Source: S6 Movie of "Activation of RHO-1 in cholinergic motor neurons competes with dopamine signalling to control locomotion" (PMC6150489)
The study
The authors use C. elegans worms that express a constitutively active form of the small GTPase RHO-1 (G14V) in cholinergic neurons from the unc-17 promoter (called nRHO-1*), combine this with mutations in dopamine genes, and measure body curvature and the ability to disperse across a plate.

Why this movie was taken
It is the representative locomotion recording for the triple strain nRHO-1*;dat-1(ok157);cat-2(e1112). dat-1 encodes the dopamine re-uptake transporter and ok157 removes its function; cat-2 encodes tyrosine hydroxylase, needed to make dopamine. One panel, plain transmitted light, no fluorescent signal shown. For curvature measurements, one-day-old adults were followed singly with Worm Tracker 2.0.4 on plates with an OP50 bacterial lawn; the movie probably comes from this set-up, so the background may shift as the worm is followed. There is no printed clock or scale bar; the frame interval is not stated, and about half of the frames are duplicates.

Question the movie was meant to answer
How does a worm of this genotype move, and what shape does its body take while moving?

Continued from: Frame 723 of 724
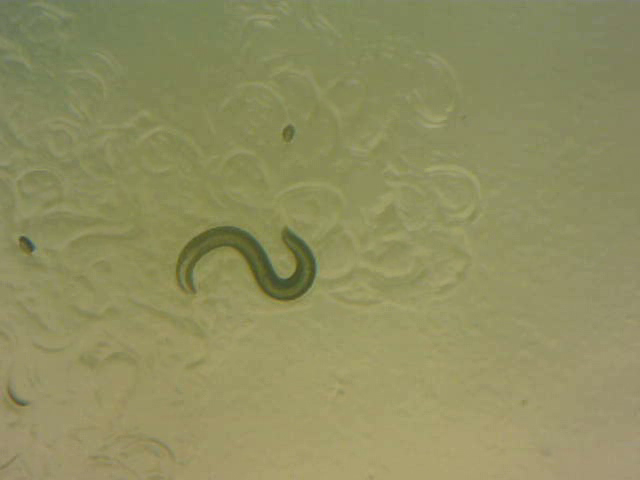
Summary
C. elegans crawls when head motor neurons start a bend, and cholinergic and GABAergic motor neurons alternate the opposing muscles as it travels tailward. Active RHO-1 probably over-drives the cholinergic side; in other work it increases acetylcholine release onto body muscle and makes worms loopy (PMC3046162), but release is not visible here. Real time is unknown, so times are frame numbers.

The worm crawled forward throughout. It began in a deep S (1), crossed its own trunk in loops on alternate sides (31–41, 123–163, 207–227), then spiralled into a coil (279) that took in almost the whole body and stalled while the head tip flicked (303–341). It broke out by switching sides (351–385). A second coil on the opposite side also filled most of the body (413–489). The next loop, on the first coil's side (519), stayed smaller and opened as the front straightened and swung out (527–601). The next front met the withdrawing tail (617–637) without coiling, and the last half-wave to form fully stayed open (685–723). Corrected for camera moves, the body's centre ended about 0.4 body lengths from its start.

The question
This worm moves actively forward by passing alternating bends backward, but those bends are exaggerated. Its body ranges from a deep S (1, 385, 723) to a loop crossing its own trunk (143, 279, 435, 553), so its route folds back and it gains little ground. It is neither paralysed nor permanently coiled.

The companion movies give one worm per genotype. Measured as the spread of the body about its centre, in body lengths, the median is 0.25 in wild type, 0.15 in nRHO-1*, 0.21 in nRHO-1*;dat-1 and 0.14 here. The triple strain therefore resembles nRHO-1*, not nRHO-1*;dat-1, as expected if losing the transporter softens nRHO-1* bends only when dopamine can be made. Single worms and unknown frame intervals make this suggestive, not proof, and speeds cannot be compared safely.

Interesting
First, successive loops and coils alternated sides (31–519) without a visible reversal. They look like exaggerated forward half-waves rather than omega turns, which are ventral and usually follow long reversals (PMC3614513). I am fairly confident; marking the vulva and imaging muscle calcium on both sides would test it.

Second, head swings continued inside a stalled coil (303–341) and often preceded a coil's release or kept a loop open (527–601, 659–723). One hook near 551–553 straightened again by 557, so single swings do not predict the next half-wave. Head circuits may keep a faster rhythm that can end an over-driven body contraction. The swings are clear, but their causal role is a guess; optogenetically silencing SMD or RMD during loop closure, and expressing active RHO-1 only in head or ventral-cord cholinergic neurons, would test it.

Third, the tightest coils came mid-movie, between self-crossing loops and later open waves, although RHO-1 is constitutively active. Another modulator or sensory state may set how far bends close, or this may be chance. My confidence is low; longer recordings of many worms, on and off food and with exogenous dopamine, could show whether distinct states exist.

